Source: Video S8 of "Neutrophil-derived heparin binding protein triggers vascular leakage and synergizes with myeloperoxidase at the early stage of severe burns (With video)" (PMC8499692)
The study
The authors use blood samples from burn patients, cultured human endothelial cells, and burned rats and mice to ask how products of neutrophils affect the vessel wall and its surface coat, the glycocalyx, early after a severe burn. One such product is hypochlorite (HOCl), made by the neutrophil enzyme myeloperoxidase.

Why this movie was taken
It is the HOCl-treated condition in a set that also includes a sham group and a group given hyaluronidase, an enzyme that degrades the glycocalyx. Blood vessels in the abdominal skin flap of a living, anaesthetised mouse are imaged with a Zeiss LSM 900 confocal microscope. Neutrophils are labelled with biotin anti-mouse Ly-6G plus iFluor 647-streptavidin. Texas Red dextran is the study's plasma tracer; the companion sham movie is described as mixing both dyes in one colour, and the single green display here is probably the same, though its legend does not say so. One panel, an 80-second recording. Scale bar 50 µm, printed in the last frame; no clock.

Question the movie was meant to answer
How do neutrophils behave inside the blood vessels of a mouse treated with HOCl?

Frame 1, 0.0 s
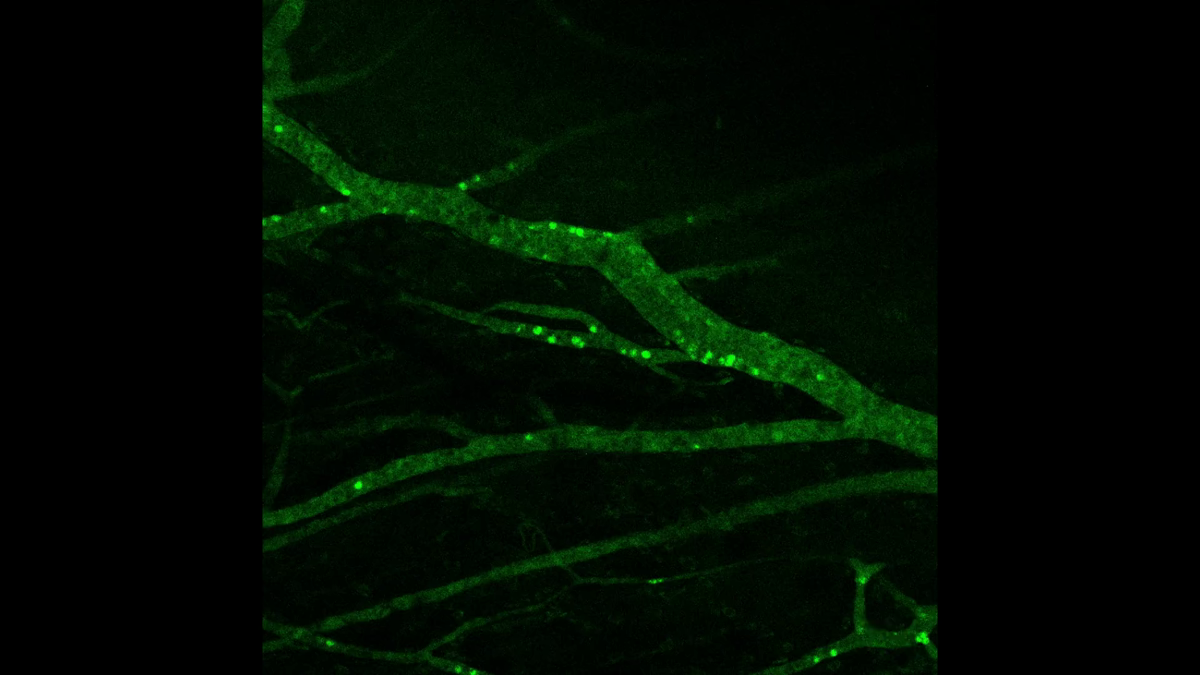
The skin flap's microcirculation drains through a branching network in which a wide vessel, probably a venule, receives narrower tributaries. A diffuse signal, from plasma tracer, unbound label or bleed-through, fills the lumens, and blood cells that exclude it probably cause their mottling. The compact bright bodies are most likely Ly-6G-labelled neutrophils. Normally, flow carries most neutrophils past an endothelium whose glycocalyx helps keep them from adhesion molecules. In inflamed venules, selectins capture and roll them, then integrins arrest them. The experiment asks whether HOCl, a neutrophil's own oxidant, shifts that balance toward wall contact, presumably by damaging this coat.

Neutrophils are already numerous and unevenly placed. Many lie along the margins of the wide vessel, with a cluster where a small, neutrophil-rich tributary joins it. Disturbed, slower flow at the junction, or delivery from the tributary, could favour that gathering. A long, straight, unbranched-looking vessel nearby holds almost none, and may be an arteriole, where neutrophils seldom adhere. The lumen signal stays within the vessels, so gross plasma leakage is not evident, although this display may not be the tracer. This margination fits a wall that holds neutrophils, but one frame cannot separate arrested cells from rolling or passing ones, nor show that HOCl caused it.

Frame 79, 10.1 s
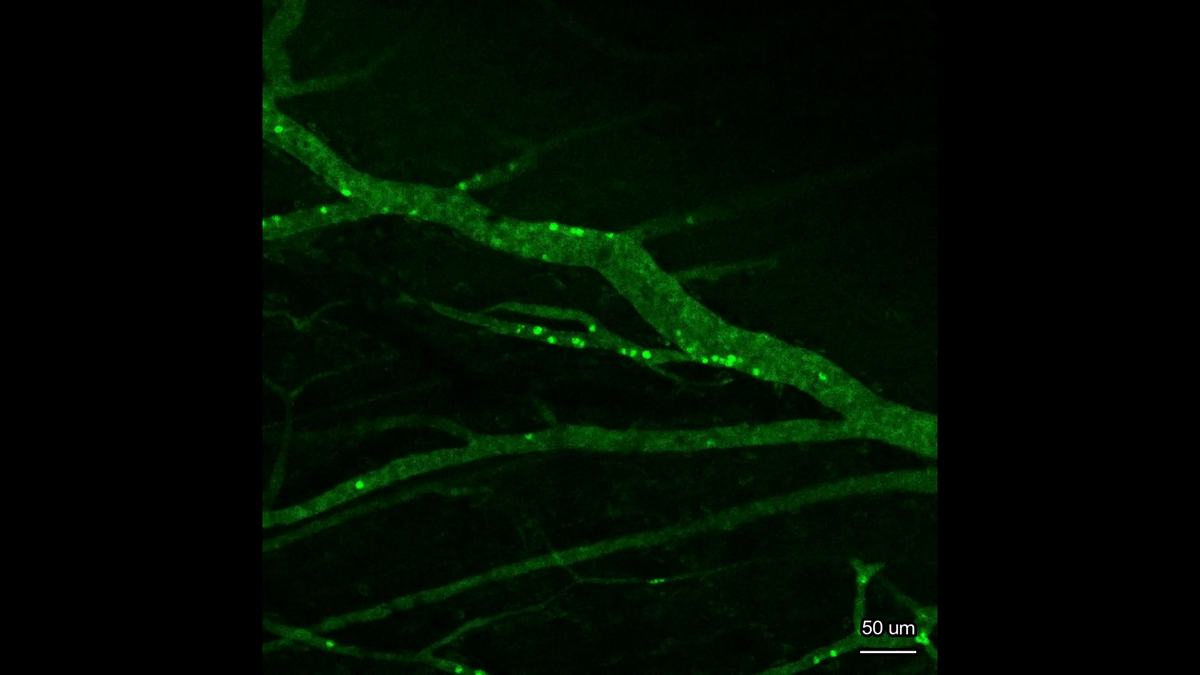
Most of the neutrophils are now shown to be held in place rather than passing. Along the margins of the wide vessel, at the junction and in its neutrophil-rich tributary, nearly all keep their positions for 10 s, while the mottled blood beside them in the wide vessel keeps changing, suggesting that flow continues there. Such stability under flow fits firm adhesion, probably by β2 integrins binding endothelial ICAM-1. In the narrow tributary, slow flow or mechanical trapping could also hold them.

Two neutrophils behave differently. One in the lower tributary creeps about 12 µm toward the wide vessel, mostly in the first 5 s, then nearly halts. A dimmer one over the wide vessel's lumen, opposite the junction, advances about 13 µm downstream in 6 s, then is hard to tell from the blood mottling. Both go with venular drainage while their neighbours stay, which resembles slow rolling or crawling on the wall; the first may be shifting toward arrest, or only pausing. In the junction cluster one neutrophil shifts about 5 µm downstream without the group dispersing. A thinned glycocalyx could expose adhesion molecules and explain this retention, but attributing it to HOCl requires the sham comparison.

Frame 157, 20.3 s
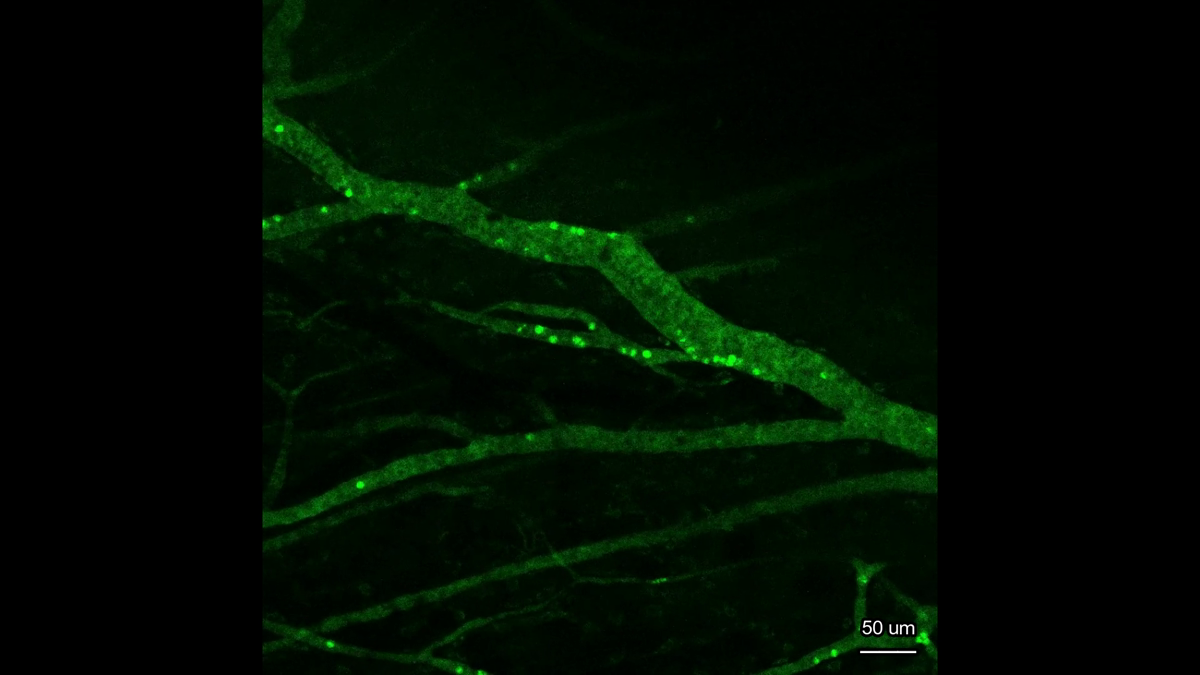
The venular wall is still retaining most of its neutrophils. Those along the wide vessel, at the junction and in the crowded tributary hold their places for another 10 s of playback, about 20 s in all, while the mottled blood keeps changing in the wide vessel. Free cells would be carried away and rolling ones displaced, so firm integrin-mediated adhesion becomes more likely. Studies often require about 30 s of immobility to call a cell adherent, a test this stretch of playback cannot settle.

Neutrophils are not the only fixed bodies. A few round gaps, about 7–13 µm across, keep their places in the wide vessel and one in the lower tributary while the mottling renews around them. They could be bound blood cells without Ly-6G, or indentations of the wall.

Retention is not quite uniform. The slowed neutrophil in the lower tributary holds almost still until about 15 s, then fades, but a faint body remains a few micrometres farther along, so it more likely left the focal plane than detached. Upstream, a neutrophil on the wide vessel's margin shifts about 2 µm, possibly slow crawling, though tissue drift of up to about 1 µm contributes.

No obvious plume of signal appears outside the vessels.

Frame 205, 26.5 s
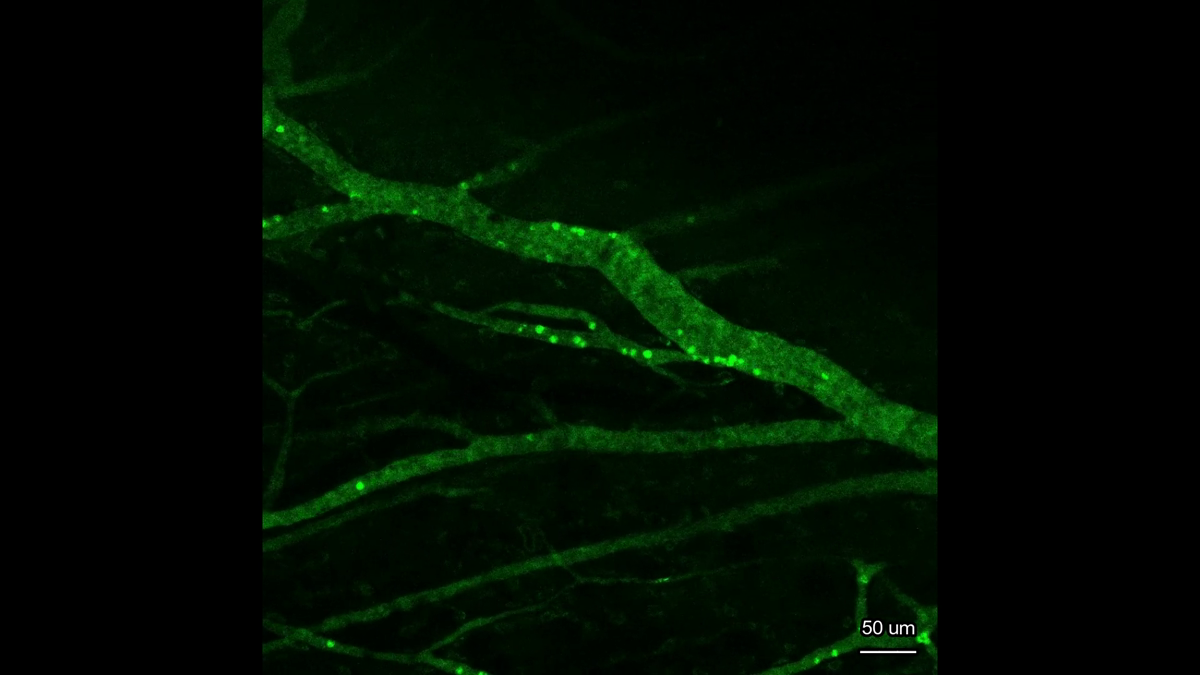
The wall keeps its grip on most neutrophils through about 26 s of playback. One downstream cell appears within the wide vessel's lumen rather than at its edge, yet shifts only about 1 µm in these 6 s, and 4–5 µm since the start, while the blood mottling around it changes. It is probably bound to the vessel's near or far wall, creeping slowly, since a cell free in the stream would be carried off.

The upstream neutrophil noted earlier is less secure. It creeps about 1 µm until 24 s, then slips roughly 3 µm downstream along the margin, looks stretched along the vessel and dims by about half. Tissue drift is only about 1 µm over the whole period, so it does not explain this. The cell may be rolling or crawling around the curved wall out of focus, or beginning to detach.

A compact body appears in only one image, in the thin vessel beside the lower tributary, and is probably a neutrophil passing in flow. An elongated neutrophil squeezed in a thin capillary has crept about 5 µm since the start, so narrow branches also retain cells without fixing them completely. The junction cluster shows no clear recruitment.

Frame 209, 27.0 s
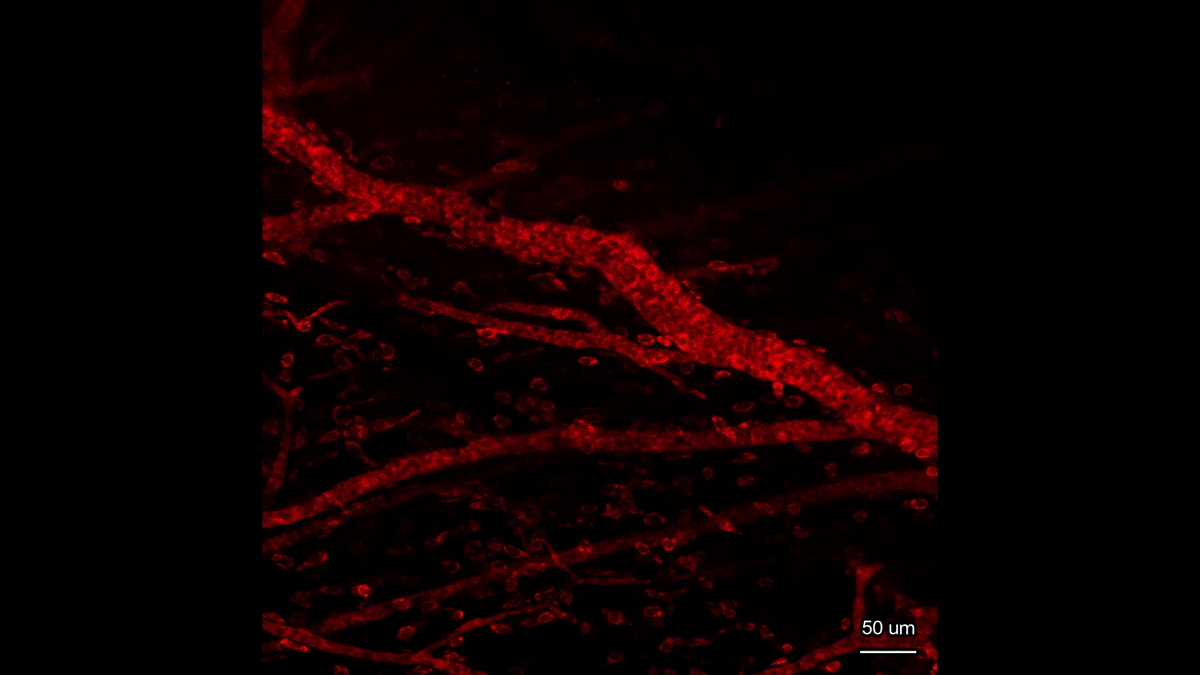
The vascular bed has not visibly lost its neutrophils: the movie has switched to another channel, probably Texas Red dextran. The first segment was therefore probably mainly the Ly-6G channel, its lumen haze coming from unbound label or bleed-through. This segment may replay the same period, so the adhesion clock cannot safely be run on past the end of the first segment.

Plasma fills the same branching network, and its dark mottling is probably erythrocytes excluding dextran. Between vessels, many ring-like cells about 12–15 µm across have a bright periphery and a dark centre, probably the nucleus. They mostly do not match the Ly-6G-bright bodies, so they are unlikely to be emigrated neutrophils. In mouse ear skin, perivascular macrophages reach across endothelial junctions and take up dextran straight from the blood without inflammation (PMC4961461), which makes such cells plausible candidates, though nonspecific staining is possible. Their label therefore need not mean that tracer leaked, and the dark interstitium argues against gross leakage now.

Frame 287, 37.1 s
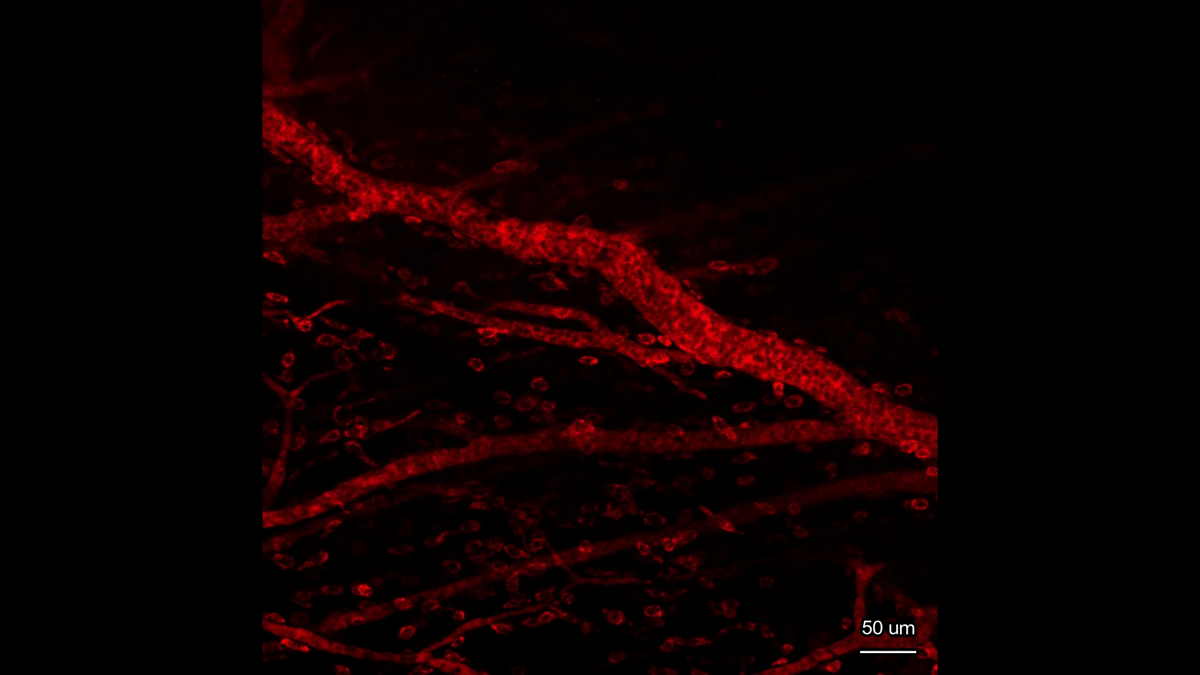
The blood keeps flowing through the venule while its wall contains the tracer. Plasma and the dark gaps between it, probably erythrocytes, shift downstream by roughly 7 µm from one image to the next in the wide vessel, about 11 µm/s if playback is real time. That is slow for a vessel this wide, so the shear on its wall is probably low. The mottling in the larger lower tributary also drifts toward the wide vessel, so that branch is perfused. A few round gaps in the wide vessel and one in the tributary stay fixed, as in the first segment, so they are bodies that exclude both dyes. Flow therefore still moves past this wall, which agrees with the view that stationary neutrophils must be held, although this channel does not identify them.

The long, straight vessel that held few neutrophils looks smooth rather than mottled. Faster flow would blur erythrocytes during scanning and suit an arteriole, but a deeper focal position could do the same.

The ring-like cells outside the vessels barely move or brighten, as expected of resident cells that took up dye earlier. No halo of dextran grows around the vessels, so there is no gross leak, though 10 s could miss a slow one.

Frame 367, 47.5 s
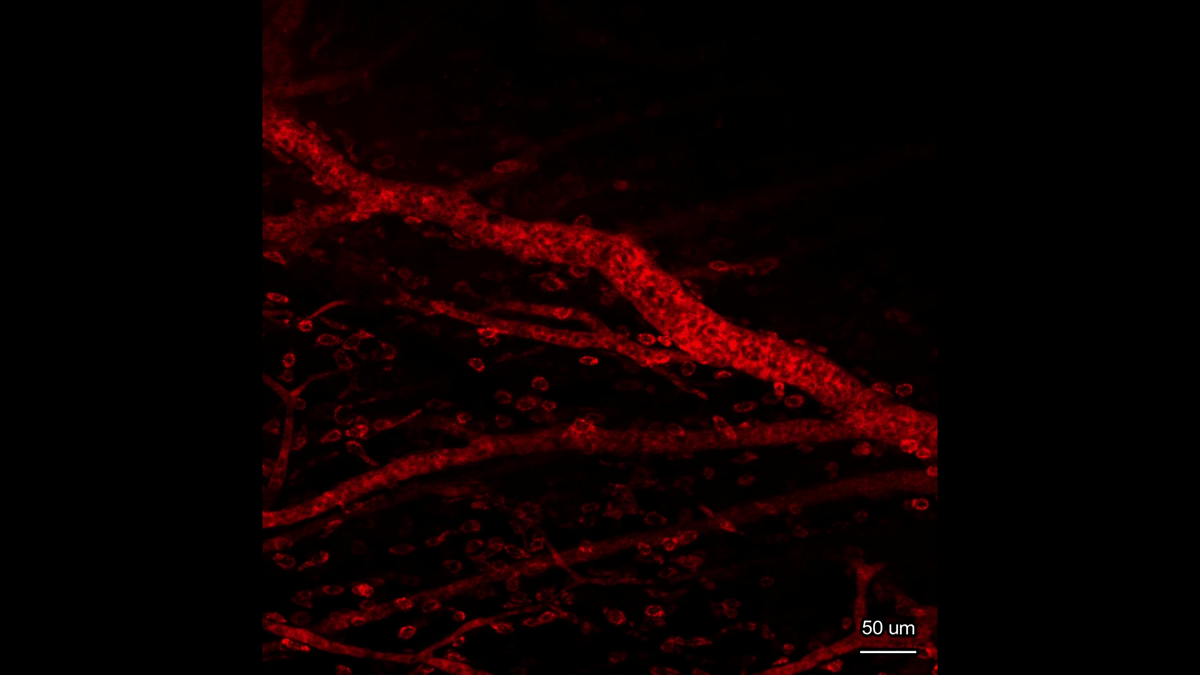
The venule stays perfused and largely tracer-tight for another 10 s, with no clear change in behaviour. Dark gaps roughly 6 µm across, about the size of mouse erythrocytes, rearrange throughout its lumen between samples. They appear as compact gaps rather than long streaks, so the cells move slowly relative to the scan. Single erythrocytes are hard to follow, but their pattern as a whole drifts downstream, toward the confluence with the lower tributary, by about 7–10 µm per image. This confirms the direction of venular drainage and suggests sluggish flow. Brief differences in how crisp the gaps look come and go, so they do not establish a change of flow.

Small dextran-marked bodies along the venule's margin hold their places, as do the ring-like cells outside. Some could be perivascular cells and others wall-bound leukocytes; without Ly-6G this channel cannot decide. The interstitium stays dark, so the wall shows no gross leak. Subtle glycocalyx loss remains possible, because this tracer does not resolve the coat.

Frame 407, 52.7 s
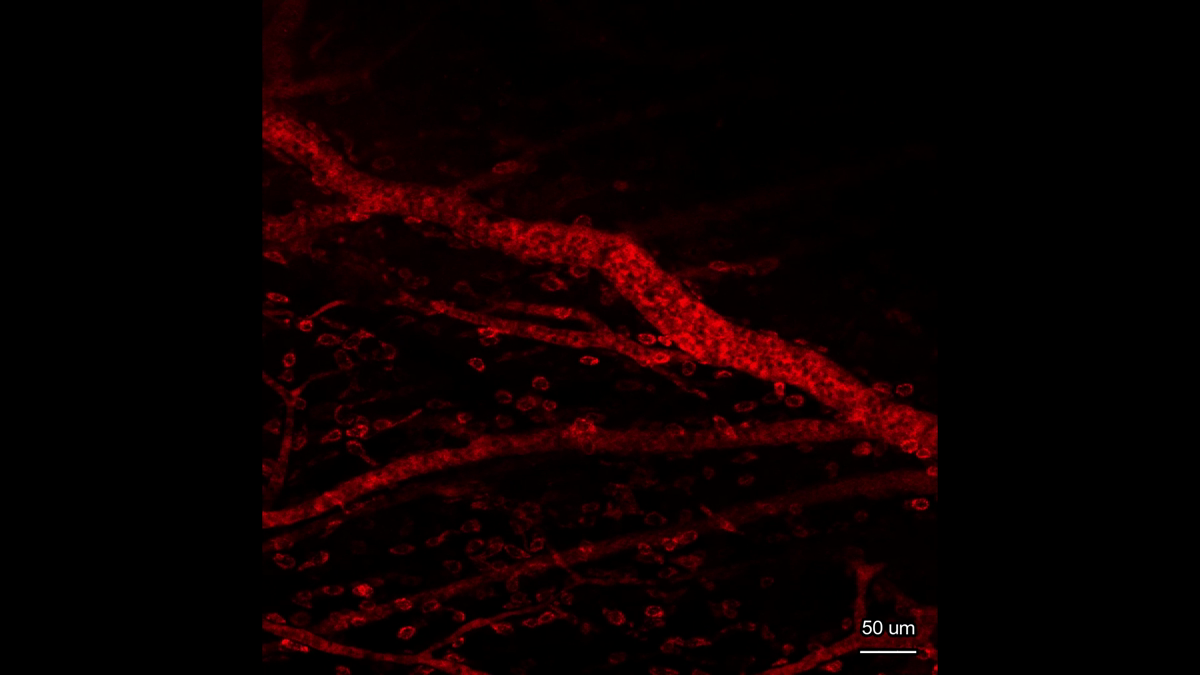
The venule keeps carrying blood past a wall that still holds the tracer, with no clear change in behaviour over these 5 s. The dark gaps in its plasma, probably erythrocytes, advance downstream together by about 10 µm between successive images, and by two and three times that over two and three images. That is about 15 µm/s if playback is real time, and less if it is speeded up. Other venules usually carry blood at hundreds of micrometres per second or more, so flow here is sluggish and the drag on a wall-bound cell is probably small.

Against that renewal, the small dextran-marked bodies along the margin and the ring-like cells outside keep their places, so they are attached or lie outside the stream. A few rounder dark-centred patterns in the venule's upstream half appear only in the latest view and could be chance groupings of erythrocytes, so they are not evidence of new leukocyte capture. The dark tissue between vessels again argues against a gross leak, while neutrophil adhesion and glycocalyx damage remain untested in this channel.

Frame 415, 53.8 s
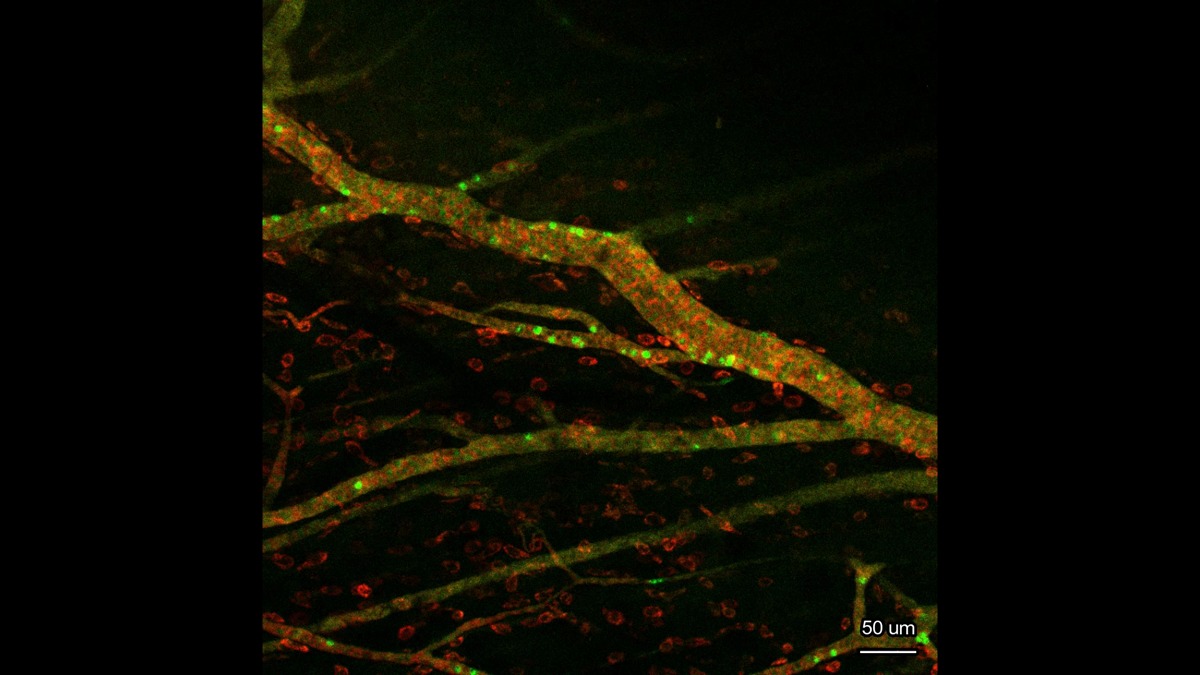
The two markers now appear together, and they place the neutrophils inside the vessels. Nearly all Ly-6G-bright cells lie within dextran-filled lumens, lining the venule's margins, gathered at the junction and strung along its crowded tributary. A few in thin branches look elongated, probably squeezed to capillary width. The ring-like cells outside, and most dextran-marked bodies along the venule's margin, lack Ly-6G, so they are probably resident or perivascular cells rather than neutrophils. No clear wave of emigration is evident, although circulating antibody might miss neutrophils that left earlier.

This third segment opens on the same Ly-6G and dextran patterns that began the first two, and the faded neutrophil in the lower tributary is bright again. The movie therefore replays one recording, so this is not new recruitment, and the earlier flow and leak readings cover the same period as the adhesion. Each pass holds only about 43 images. If the stated 80 s is the recording time, those images lie about 1.9 s apart, playback is about threefold too fast, and the retained neutrophils have already stayed longer than 30 s. Mismatched mottling between markers inside the venule may reflect blood moving between channel scans.

